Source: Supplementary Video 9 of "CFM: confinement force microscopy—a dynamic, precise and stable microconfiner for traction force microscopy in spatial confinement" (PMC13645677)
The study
The authors build a motorised device that holds live cells between two soft polyacrylamide gels at a controlled spacing on a spinning-disk microscope. Fluorescent beads in the gels let them measure the forces cells exert on their surroundings.

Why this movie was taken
It is one of several proof-of-concept recordings applying the device to other cell types and situations, here long confinement of one C2C12 cell. The cell lies between a soft bottom gel (1.2 kPa) and a stiff top gel (21 kPa), both coated with fibronectin. Green is labelled C2C12 membrane (the dye or reporter is not named in the text available); red is the fluorescent beads in the gels. One panel shows a 3D rendering seen from the side, with z pointing up. No drug treatment is mentioned. The caption gives 12 h of confinement; the printed clock runs from 00:00 h to 10:30 h in the last usable frame. The frame interval and gel spacing are not stated. Scale bar 20 µm.

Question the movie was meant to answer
How do the shape, position and surface of a single cell behave over many hours of confinement between a soft and a stiff gel?

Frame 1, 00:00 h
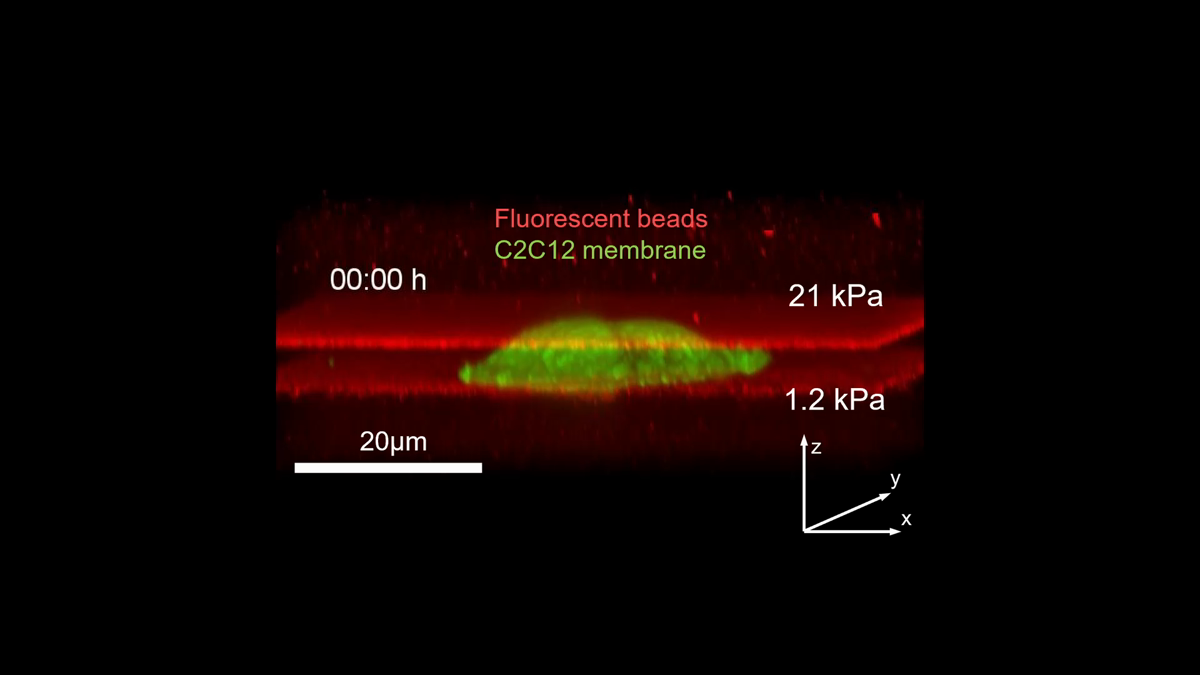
A C2C12 cell, a mouse myoblast, is held between two fibronectin-coated gels, so its integrins can bind both above and below. Such cells normally pull on matrix through actomyosin linked to focal adhesions, and the membrane and underlying cortex adjust as the cell spreads, contracts or is squeezed. Here the two faces meet very different resistance: 21 kPa above, 1.2 kPa below. The soft gel should yield more to a given push or pull, and bead displacement reports that yielding. The experiment asks whether the cell keeps a stable shape, position and surface over hours of this asymmetric load.

At the start the cell is already flattened and elongated, about 33 µm long, with tapered ends that probably mark adhesive protrusions. It spans the narrow gap and appears to contact both gels. The lower bead layer bows downward beneath the cell body by somewhat less than 1 µm, suggesting that the compressed cell is indenting the soft gel. The stiff gel's visible edge is straight, but it lies in front of the cell, so it would not reveal a local dent. The domed part above that edge is probably the cell's upper side seen obliquely through the gel, not penetration into it. Bright membrane patches could be surface folds, small protrusions or internalised vesicles. A shallow cleft divides the upper outline into two lobes; its cause is unclear, and no large rounded blebs are evident.

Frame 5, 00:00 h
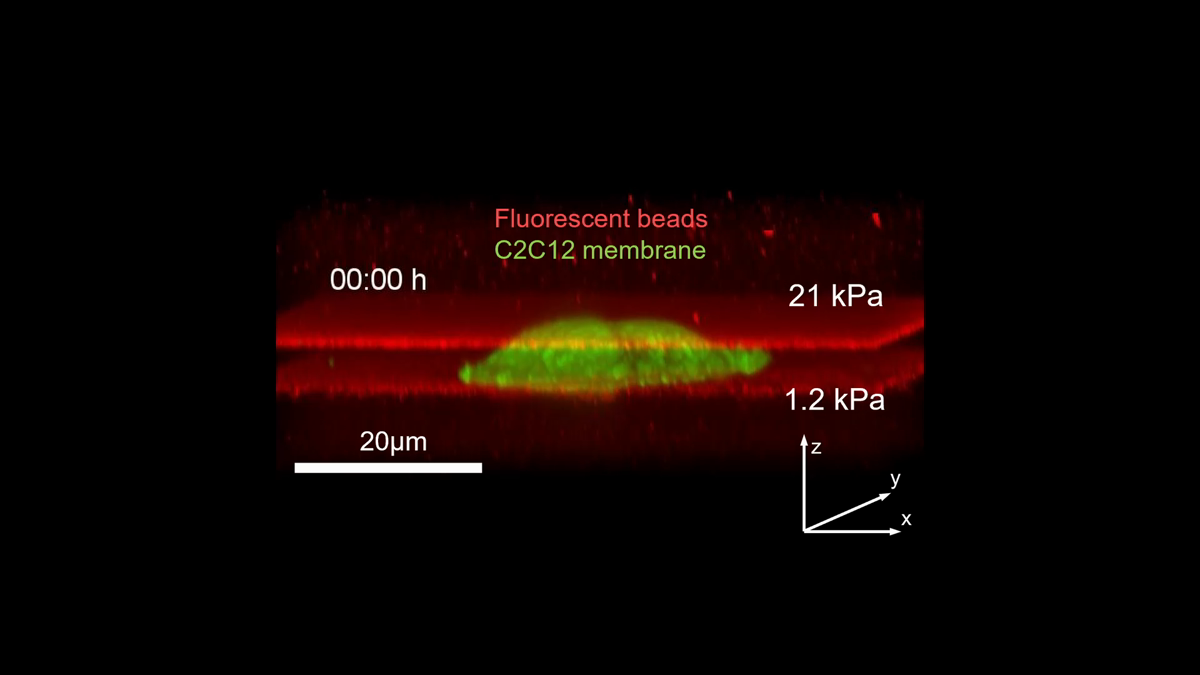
The cell has not moved on from its starting state: the clock still reads 00:00 h, and its tapered ends, two-lobed upper outline, bright membrane patches and the dip in the soft gel beneath it are all the same. This is the same time point held on screen, so the lack of change is no evidence that the cell is mechanically stable. In other adherent cells, membrane ruffles and small protrusions turn over within minutes, so a truly later volume would probably differ at least in the fine membrane texture.

The state does serve as the reference for what follows. With no earlier, unconfined view of this cell, the frames cannot separate how much of the soft gel's indentation comes from passive squeezing of the cell body and how much from forces the cell generates itself. Later changes in the dip, set against changes in cell shape, may help.

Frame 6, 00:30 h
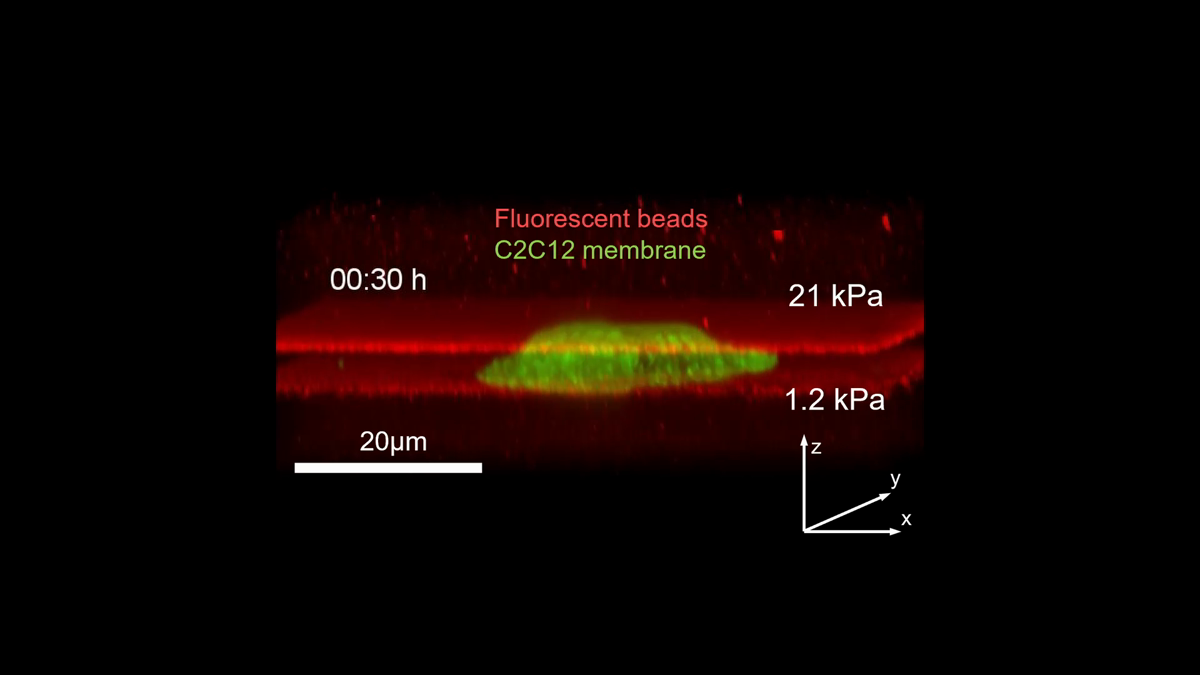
The myoblast stays confined but remodels its outline, drawing in one end while the other holds. The whole field, including gel beads away from the cell, has drifted by about 1 µm, so the cell's apparent sideways shift is not migration. Measured against those beads, the tip on the side of the clock label has retracted by roughly 1 µm, and its knobbed end has become a smooth wedge; the opposite tip has barely moved. Probably adhesions at the first tip released or slid inward under actomyosin tension, though the movie labels neither adhesions nor myosin.

The cleft in the upper outline has largely flattened into a broad plateau, which suggests a temporary surface fold rather than a fixed division between lobes. The gels look slightly closer together, so the cell may also have been pressed flatter. The fine membrane pattern has changed, but no large bleb is evident. The dip in the soft gel persists, so the cell still loads it; passive and active contributions remain inseparable.

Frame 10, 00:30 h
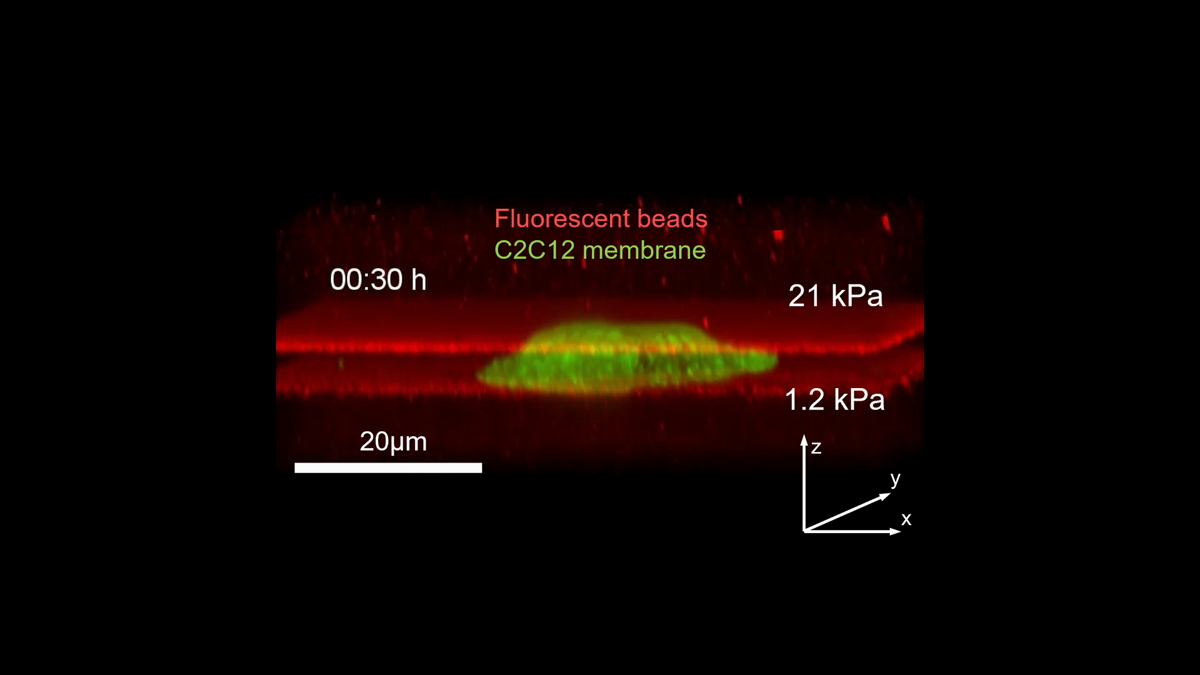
The myoblast has no new behaviour to report: the clock still reads 00:30 h, and the wedge-shaped tip, flattened upper outline, membrane pattern and dip in the soft gel are all identical. The same volume is being held on screen, so this says nothing about whether the cell has settled after drawing in its end.

The jump from 00:00 to 00:30 h suggests sampling about every half hour, which limits what the movie can show about the cell surface. In other cells, blebs swell and retract within a minute or two and ruffles turn over in minutes, so several could come and go between volumes. The absence of large blebs so far therefore argues only against persistent ones. For the same reason, the tip's retraction could have been one quick adhesion release or a slow slide. Slower changes in cell length, position and gel indentation are better suited to this sampling.

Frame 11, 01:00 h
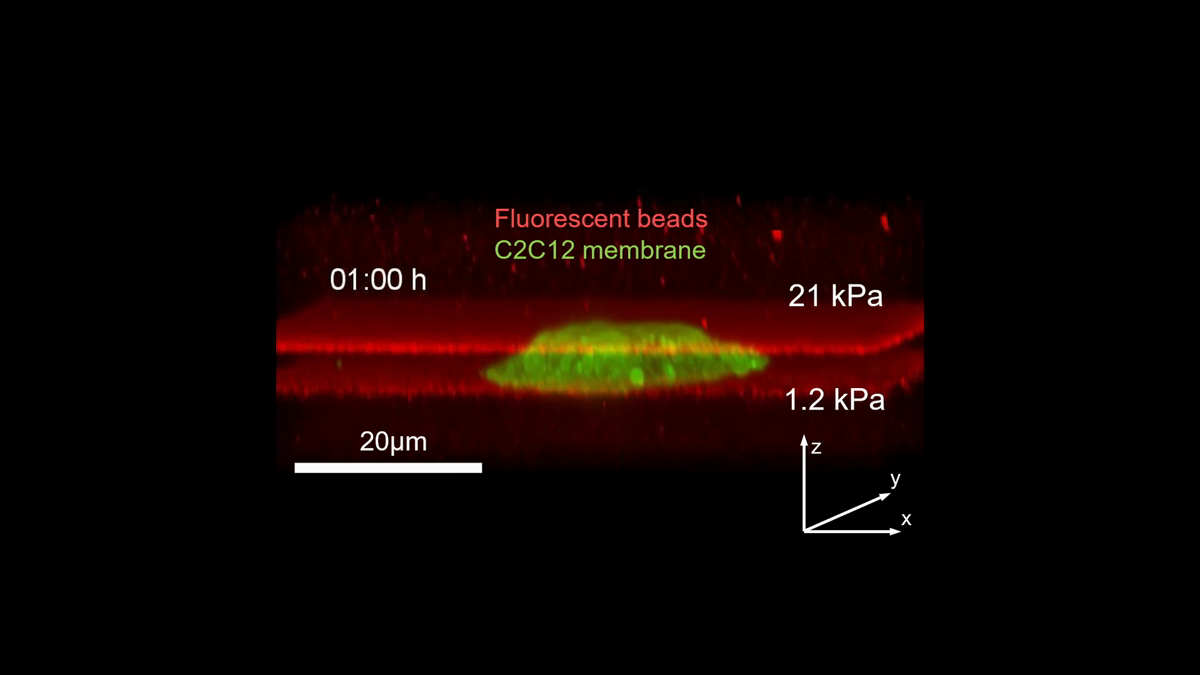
The myoblast goes on shortening, and now both ends draw in. Measured against the beads, each tip has moved inward by about 0.7–0.8 µm, taking the cell from about 32 to 31 µm long, and the formerly blunt end has narrowed to a point. Because the two ends retract by similar amounts, this looks like contraction rather than migration, probably actomyosin tension outpacing adhesion at the tips. The gel spacing looks unchanged, so further squeezing is not an obvious cause; the cell may also be widening in depth, which this view hides.

The membrane has reorganised from many fine patches to a smoother surface with a few larger ones. The brightest, near the soft-gel side, is rounded and just over 1 µm across. It could be a small bleb, an internal vesicle or gathered membrane left as the cell shortens. The broad upper plateau persists, and the cell still presses into the soft gel.

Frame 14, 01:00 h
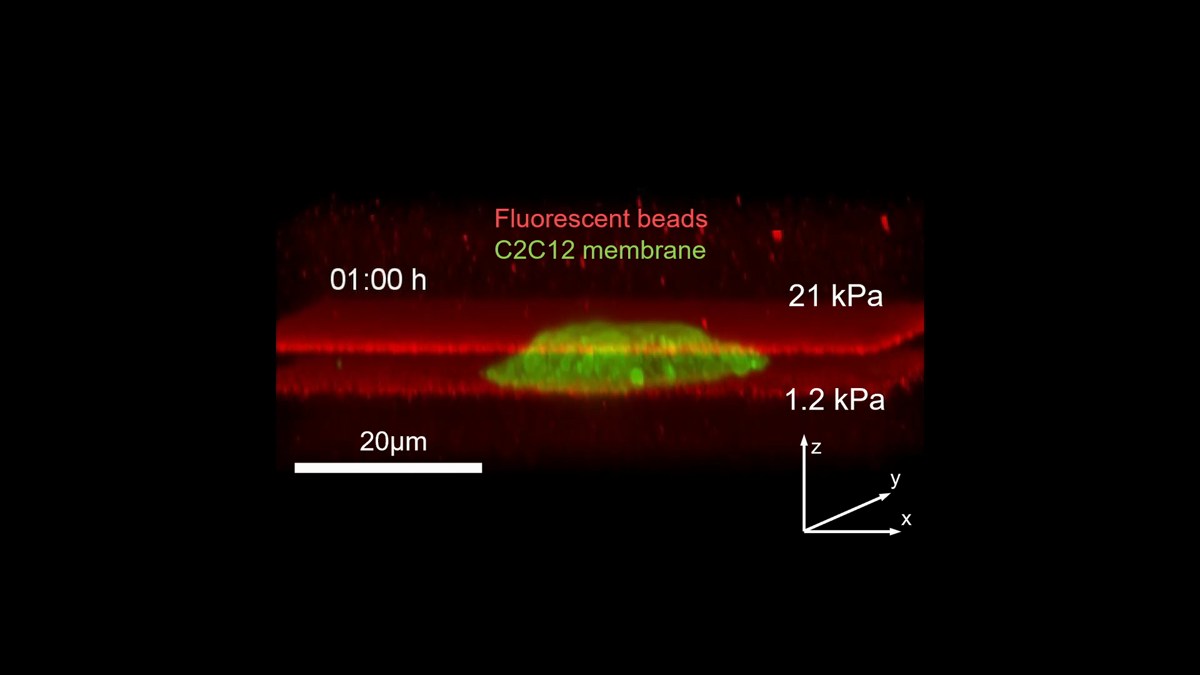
The myoblast shows nothing new: the clock still reads 01:00 h, and its pointed tips, upper plateau, bright rounded membrane body and dip in the soft gel are unchanged. The same volume is being held, so this is not evidence that the shortening has stopped.

The next volume can help test the open explanations. In other cells a bleb usually retracts within minutes, so if the bright body is still there half an hour later, an internal vesicle or a stable membrane fold becomes more likely. The loss of about 2 µm in length over the first hour could be a passing contraction, after which the tips should extend again. It could also be the start of rounding, as before division, but mitotic rounding in other cultured cells usually takes tens of minutes and draws the ends in much further, so the modest change so far gives that little support.

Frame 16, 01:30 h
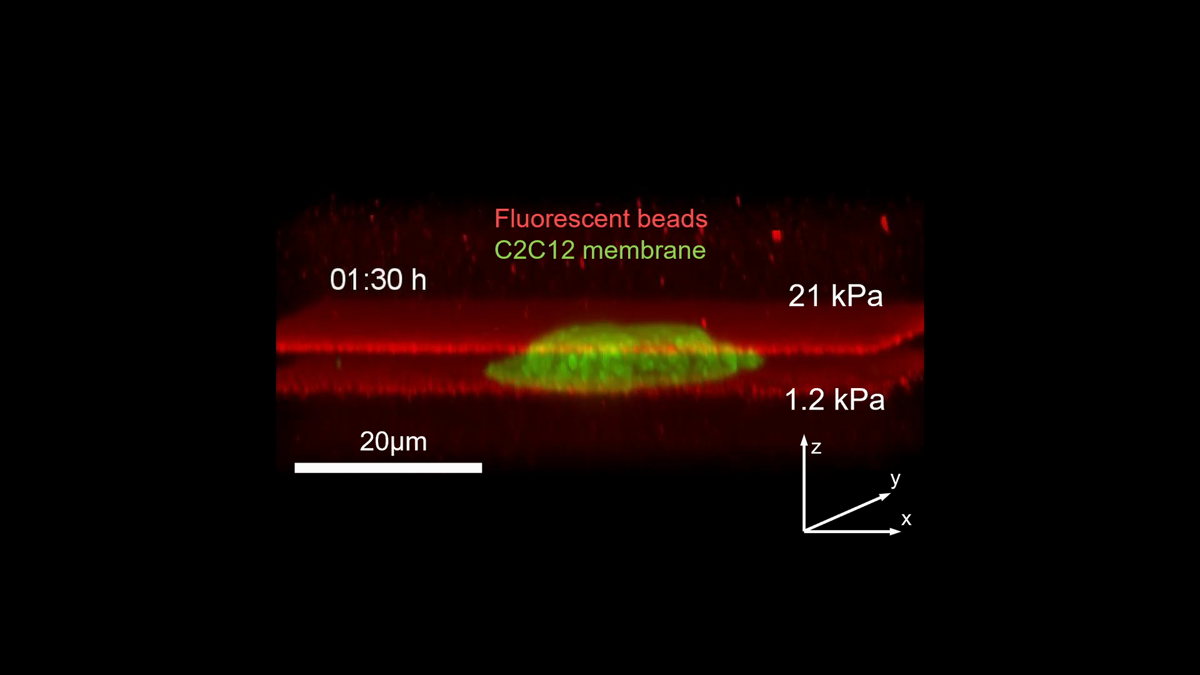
The myoblast keeps shortening for a third interval, and the bulk of one end draws in faster than its tip. The reference beads hold still, so this is real: the end nearer the stiffness labels retracts about 0.7 µm and the other about 0.4 µm, leaving the cell just under 30 µm long. At the faster end, the taper has become a blunt, bright-edged shoulder with a narrow knob beyond it. A small adhesion probably still holds that knob while the cortex behind it contracts, as in retraction tails of other adherent cells, though a new small protrusion could look the same.

The rounded membrane body near the soft gel is no longer where it was, replaced by many smaller patches. That weakens a stable fold and fits a retracted bleb or a vesicle that moved or dispersed. The gel spacing and the dip in the soft gel look unchanged, so continued slow contraction explains the shortening better than added squeezing. The ends remain extended, which still gives little support to mitotic rounding.

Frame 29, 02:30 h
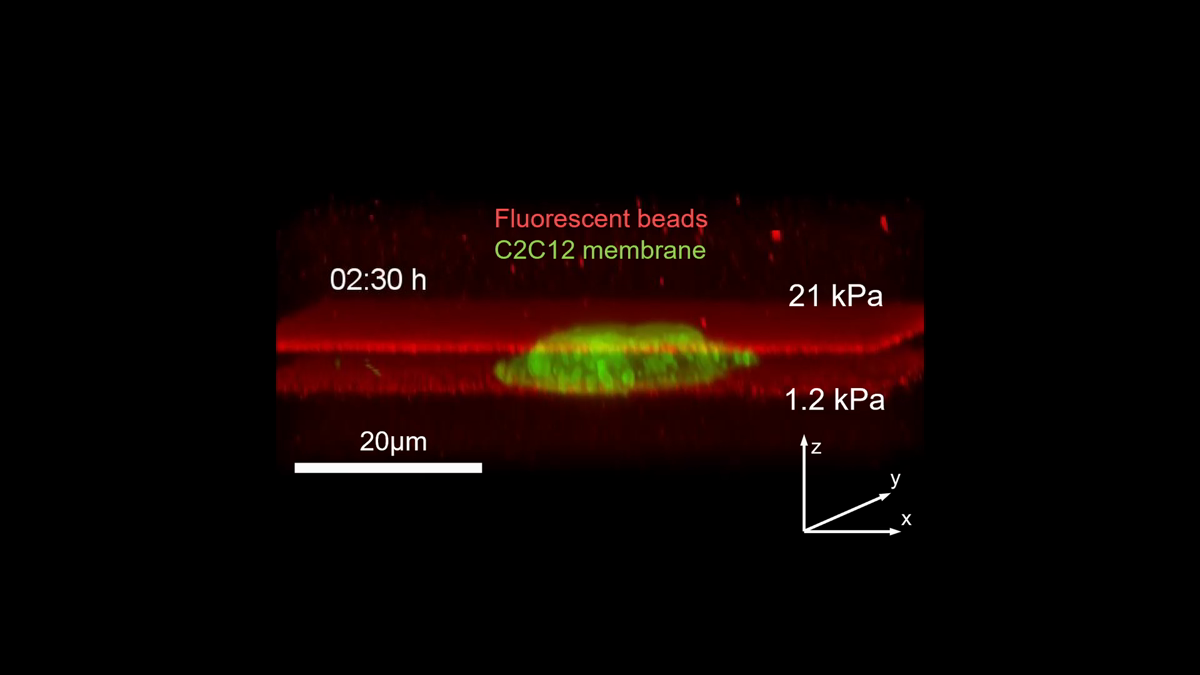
The myoblast keeps contracting lengthwise, and one end thins into a tail. Over this hour the end under the clock label draws in about 1 µm and the other about 0.6 µm, leaving the cell roughly 28 µm long. That is slower than in the previous half hour. At the end nearer the stiffness labels, the narrow knob first rounds up, then becomes a thin, beaded strand as the bulky shoulder behind it recedes. This strengthens the retraction-tail reading over a new protrusion: a remaining adhesion probably anchors the tip while cortical tension pulls cytoplasm back. The opposite end is now blunt and slightly necked, perhaps a similar pull at an earlier stage.

Membrane gathers into larger bright folds or vesicles, including a rounded body of just over 1 µm near the soft gel, probably excess surface from shortening. The shallow cleft in the upper outline returns, so that fold seems recurrent. The gel spacing and the dip look much the same, so added squeezing remains unlikely.

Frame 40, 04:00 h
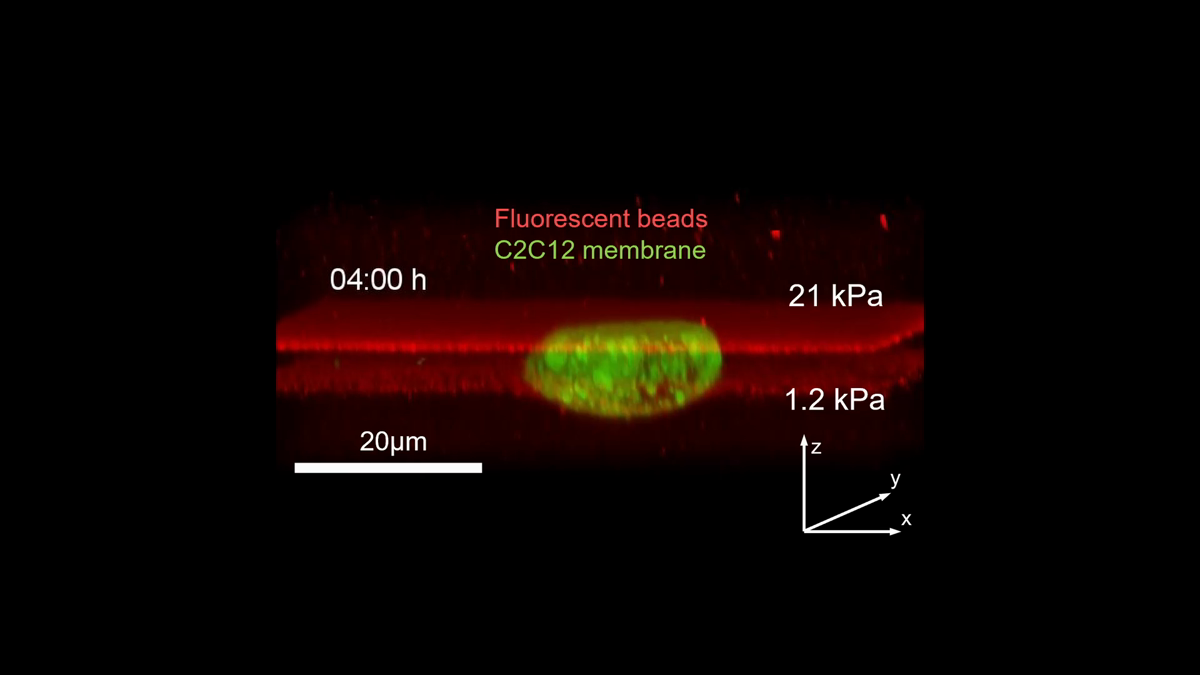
The myoblast now rounds up and presses deeper into the soft gel. Over 90 minutes it shortens from about 28 to 21 µm, fastest in the last half hour, when the beaded tail disappears and that end becomes smooth and convex. The tail's last adhesion probably let go, allowing the body to absorb its contents. Meanwhile the cell's lower face descends about 2.5 µm, mostly in that same half hour, and the soft bead layer bends down around it. The stiff gel's visible edge lies in front of the cell and cannot show a local dent, but the cell's upper outline turns flat rather than bulging upward, so the soft side seems to take most of the deformation. The gel spacing away from the cell is steady, so the added indentation comes from the cell's own shape change, probably cortical tension and internal pressure redistributing its volume toward the compliant side.

Mitotic rounding, which I gave little support earlier, is now more plausible, but chromatin is unlabelled, and detachment or stress could also round the cell. Large bright membrane bodies persist across volumes, favouring vesicles or stable folds over brief blebs.

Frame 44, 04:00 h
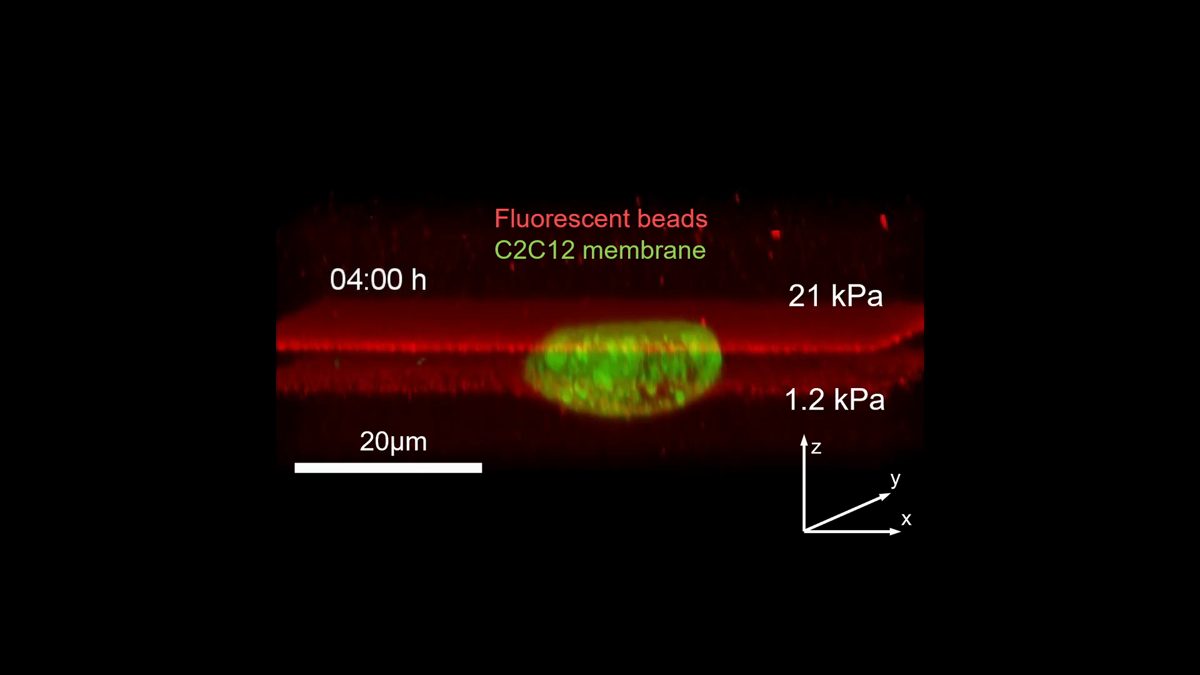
The myoblast shows no new behaviour: the clock still reads 04:00 h, and its rounded ends, large membrane bodies and deep bulge into the soft gel are unchanged. The same volume is being held, so this does not show that rounding has finished.

The next volumes can help separate the causes of rounding. Mitosis in cultured mammalian cells usually takes about an hour, though confinement has prolonged it in other cell types; a cleavage furrow and two daughters would settle the matter. Respreading as one cell would favour a temporary loss of adhesion, while staying round for hours, or breaking up into blebs, would point to lasting detachment, stress or death. The soft gel offers a second readout. Polyacrylamide is largely elastic, so its dip should become shallower if the cell relaxes or flattens, and persist only while the cell keeps pushing.

